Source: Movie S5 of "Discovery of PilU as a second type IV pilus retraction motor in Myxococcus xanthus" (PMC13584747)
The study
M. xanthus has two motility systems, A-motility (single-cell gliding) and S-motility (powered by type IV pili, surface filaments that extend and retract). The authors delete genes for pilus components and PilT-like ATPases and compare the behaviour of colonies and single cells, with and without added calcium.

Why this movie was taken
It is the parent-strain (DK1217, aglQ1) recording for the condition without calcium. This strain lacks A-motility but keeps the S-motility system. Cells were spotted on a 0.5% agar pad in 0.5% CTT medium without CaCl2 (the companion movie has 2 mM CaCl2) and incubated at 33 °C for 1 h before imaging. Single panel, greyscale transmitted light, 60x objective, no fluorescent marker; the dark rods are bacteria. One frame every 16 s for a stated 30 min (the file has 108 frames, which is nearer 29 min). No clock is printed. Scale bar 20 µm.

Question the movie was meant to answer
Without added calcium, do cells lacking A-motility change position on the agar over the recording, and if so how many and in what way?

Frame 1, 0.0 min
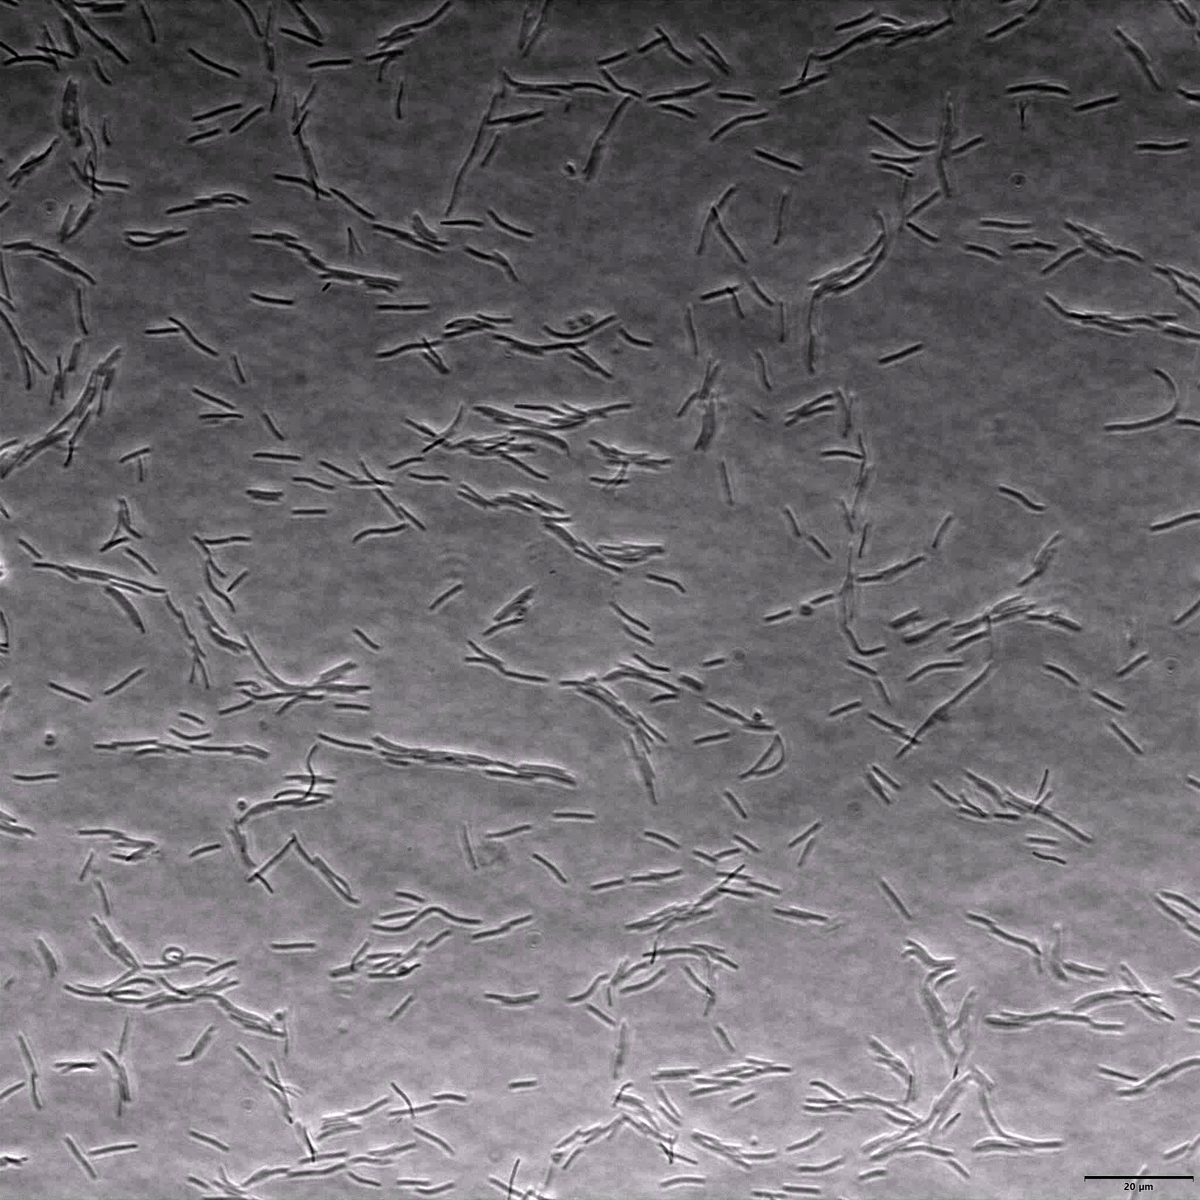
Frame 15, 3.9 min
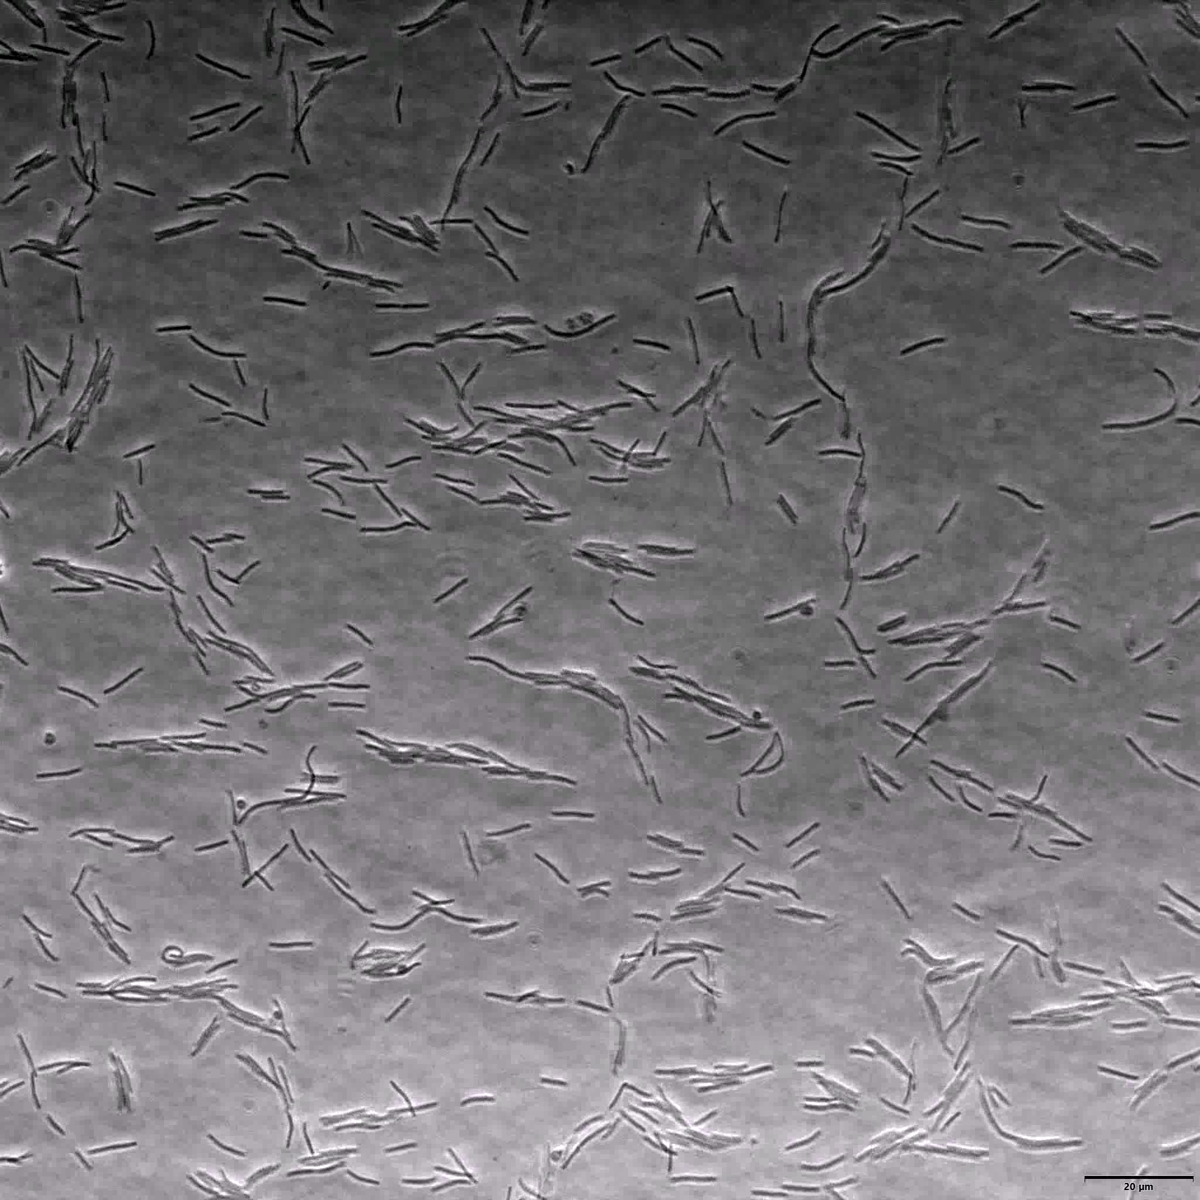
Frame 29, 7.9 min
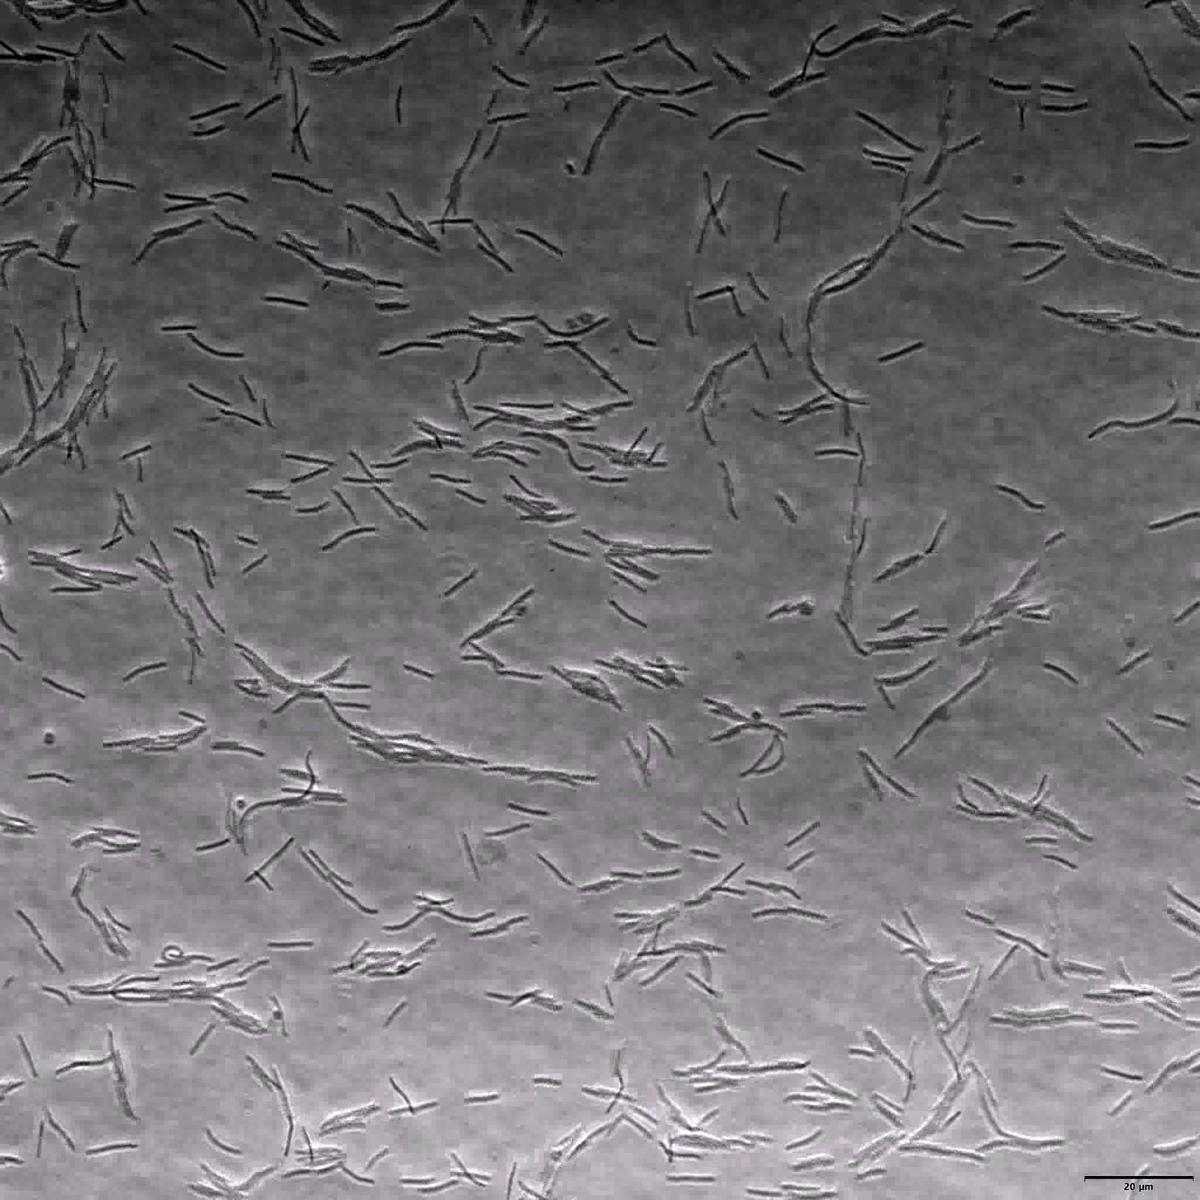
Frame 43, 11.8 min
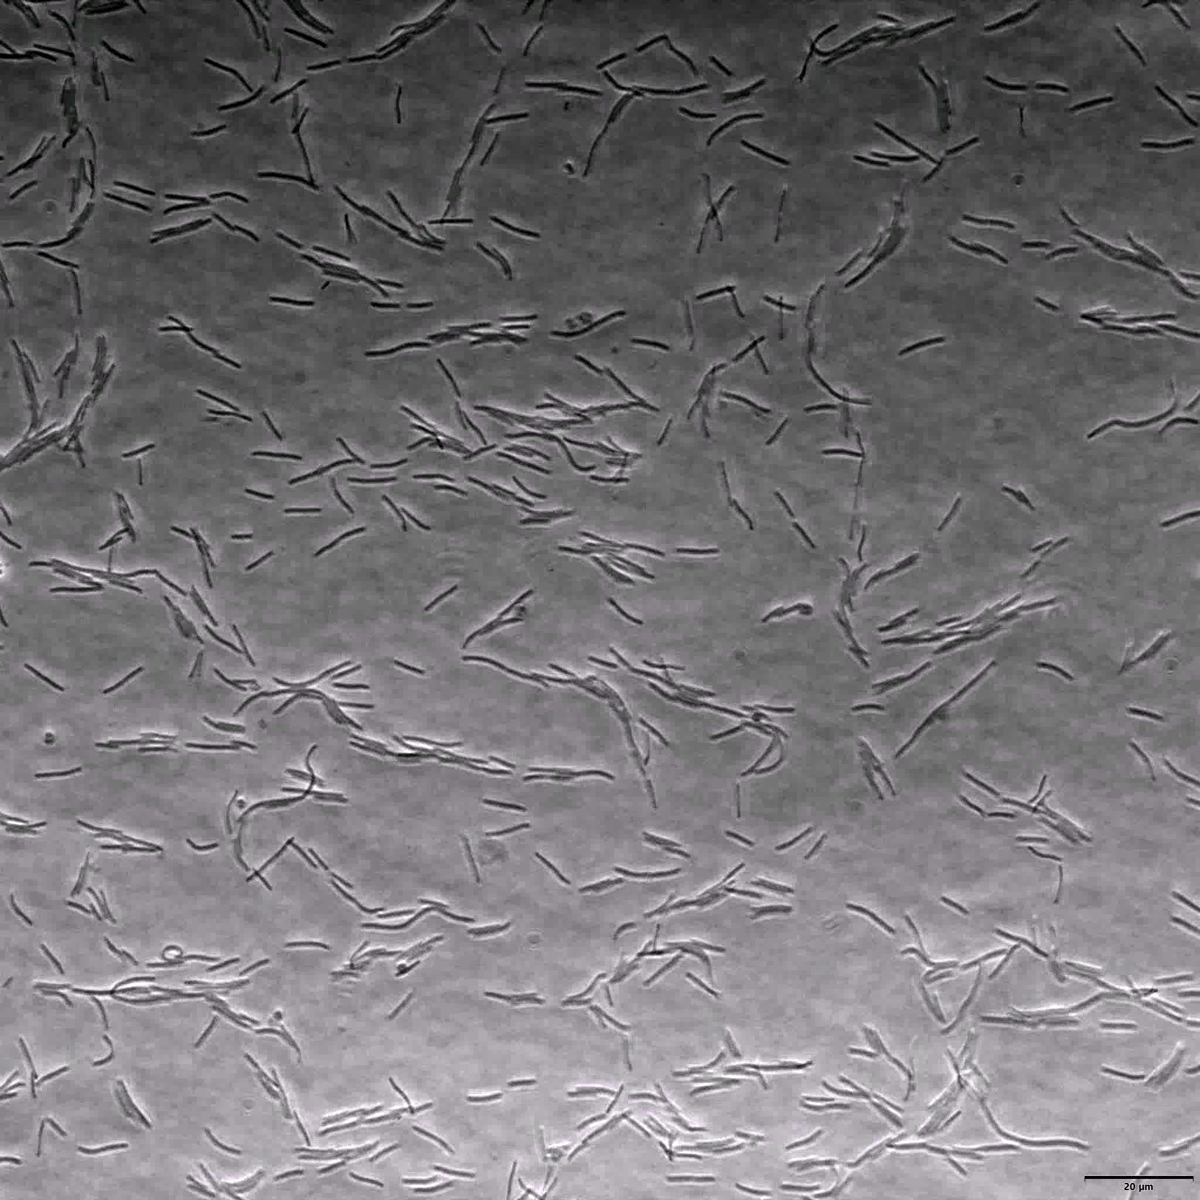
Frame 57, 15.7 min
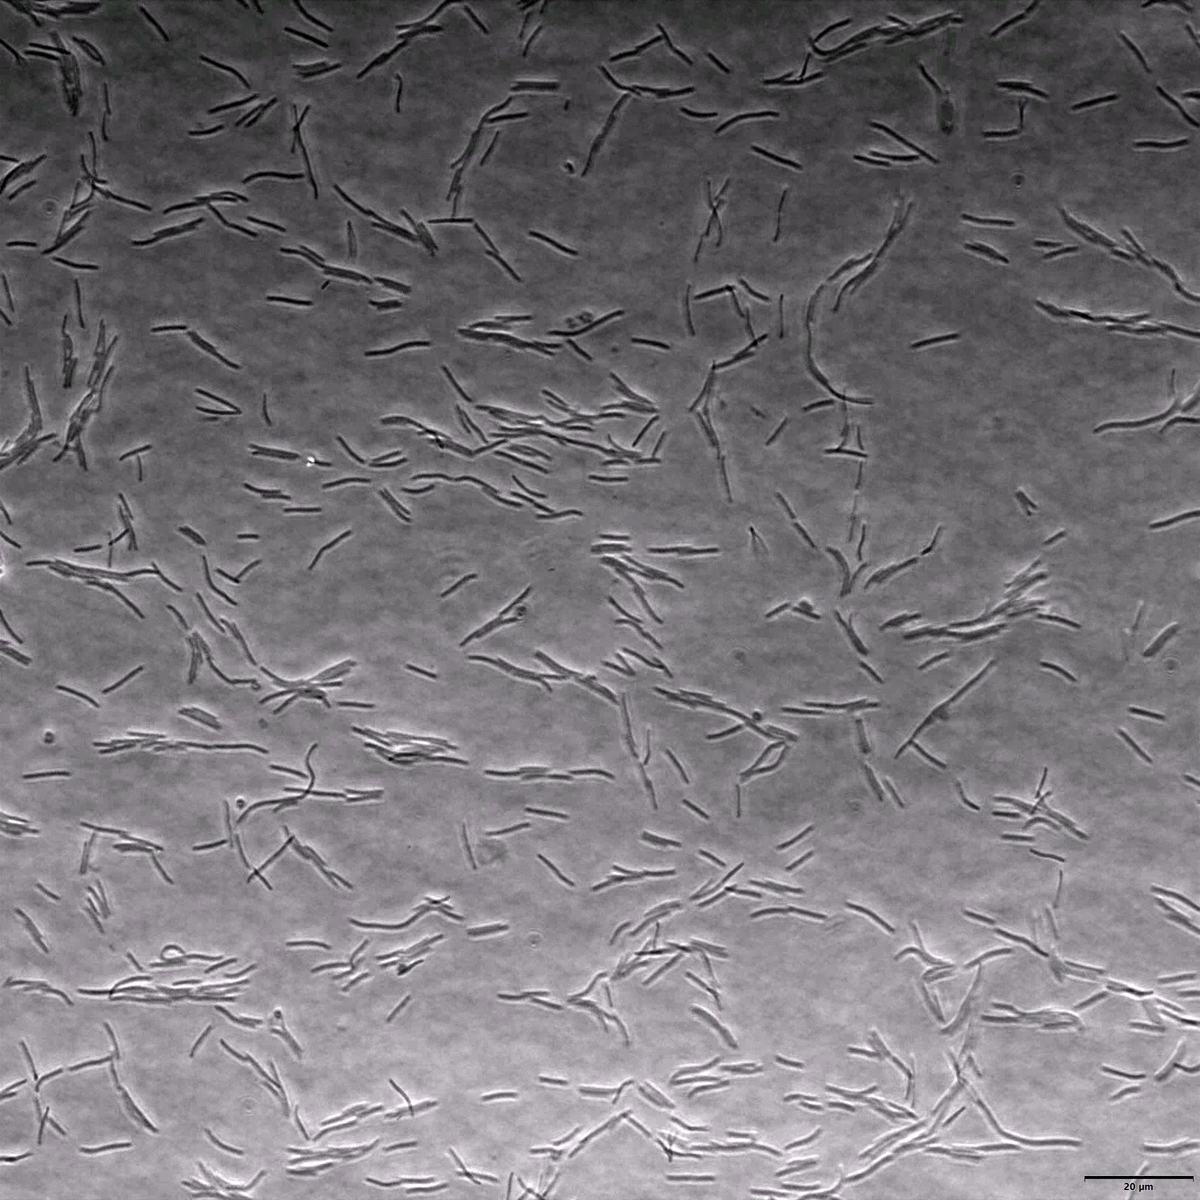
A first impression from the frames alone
An isolated cell shuttles along one fixed line for half an hour. The frames show this cell running out and back along its own axis with no neighbour touching it. Earlier tracking gave a lane about 17 µm long, sideways straying of about 0.3 µm and roughly nine turns, with rests at the same far point twice. S-motility is usually described as needing close neighbours or their exopolysaccharide, so sustained travel by a lone cell lacking the gliding motor is notable. The fixed lane and repeated resting point suggest that something on the agar guides or anchors it, such as its own exopolysaccharide trail. They could also mean that regular pole switching on a stiff rod is enough to keep it in line. The cause is a guess.

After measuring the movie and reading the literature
Pilus-driven bacterium shuttles along one lane
A bacterium without its gliding motor, touching no other cell, moved to and fro about nine times along a slightly curved track that it mostly retraced, and to-and-fro movement of this sort is common among its neighbours and absent in mutants that cannot make or pull in pili.

Tests first: whether a surface trail guides this cell could not be tested. There is no movie of a strain without exopolysaccharide, no stain, and no known unguided cell to show how well a rod retraces its path by chance.

What is seen is pilus-driven shuttling. The parent strain DK1217 lacks the gliding motor. The short cell above the left branched cluster ranges over 17 µm and turns nine times (independent tracker). It rests at the same far spot in two of three outward trips; the two rests differ by 0.02 µm, while the third trip stopped short. It is the farthest-ranging of 54 isolated tracks, but shuttling is common: 26 of 54 isolated tracks here and 42 of 66 with calcium turn at least twice. None of 126 isolated ΔpilA or ΔpilT tracks does, nor any of 47 ΔpilU tracks at the same threshold. Drift, flow and leaky gliding are therefore poor explanations.

The first description needs narrowing. The lane is curved and tight only until about frame 71; the near end then takes a second heading, and the cell finally leaves past its old end. The cell touches nothing but lies a median 3.4 µm from its nearest neighbour, under half its 7.2 µm body. By the definition in PMC3016331 it would mostly not count as isolated.

Does the surface remember the path? Counting each departure beyond a body length once, this cell came back tightly in two of three (0.1° and 0.5°; the third missed by 11.1°). In this movie 10 of 13 departures, from 9 cells, return within 0.2 µm and 8 of 13 within 2°. In the calcium movie only 4 of 7 and 0 of 7 do. A rod has no memory beyond its length, so tight returns hint at an external lane, but the evidence is mixed and a stiff rod that reverses is not excluded. Exopolysaccharide is only one candidate for such a lane. A small fixed spot near the far stop could be an anchor; this is one case.

The paper reports that nearly all parent cells move; I read the Fig 6 legend but could not view the figure or the supplementary figures. The nearest known result is PMC4881031: well-isolated pilus-only cells travelling on trails under a coverslip. What is left is the agar pad and the retracing of one lane, a small addition.

Timing is uncertain: companion clocks run at 18.6-24.2 s per frame, not 16 s.

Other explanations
1. Stiff rod with pole switching and no lane, about 35%. For: long rods stray little sideways; S1 headings return loosely (0 of 7 within 2°); this cell's third return missed by 11.1°. Against: its heading changes by 17-18° along the lane and was restored within 0.5° in 2 of 3 departures.
2. Pull from neighbours or their matrix, about 25% as a contributor (overlaps). For: median gap 3.4 µm, below a body length. Against: the long rests are farther from the cluster, gap 5-6 µm. Not tested.
3. Fixed anchor at the far end, about 20% as a contributor. For: same far stop twice, and a small static dark spot near it, seen also when the cell is away. Against: third trip stopped short; one cell, one spot.
4. Drift, flow or tracking error as cause of the shuttling, under 3%: drift at most 4 px here, and ΔpilA and ΔpilT isolated tracks have median ranges of 0.26-0.30 µm.
5. Residual gliding in the aglB1 mutant, under 5%: 0 of 126 isolated ΔpilA or ΔpilT tracks range over 2 µm. One of 31 non-isolated ΔpilA tracks in S2 does; not checked by eye.

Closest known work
PMC4881031 (passages opened): nearest. Under a coverslip on solidified medium, 10 well-isolated gliding-minus, pilus-plus cells moved at 2.59 µm/min, 49% of movements more than a cell length from neighbours, apparently confined to trails proposed to hold EPS. Same: pilus-only cells on trails. Left as new: an open agar pad and a scored retracing of one curved lane by one cell, which is a detail.
PMC3016331 (passages opened): isolated A-S+ cells move by pili in methylcellulose on polystyrene, not on 0.3% agar; shed EPS anchors pili and cells follow EPS trails on agar. It defines isolation as more than about one cell length, which the present cell mostly fails.
PMC4731782 (passages opened): 30 min tracks of isolated cells in methylcellulose; EPS-pilus binding proposed to keep cells on track; says isolated A-S+ cells do not move on agar.
PMC7668184 (passages opened): single-cell pilus motility on coated glass; pilus activation switches pole on reversal.

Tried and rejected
Cells at x~237,y~580 (touches neighbours) and x~130,y~680 (moves little) were examined and are not the one described. A track that jumped to debris was discarded. Two population runs gave no output and were redone. The pair statistics of a check (7 of 8 cells in S5, 3 of 5 in S1) reuse the same departures many times; I replaced them by one score per departure, which weakens the lane claim. Limits: tracks need at least 50 frames and a median gap over 1 µm, favouring cells that stay apart; one movie per condition.

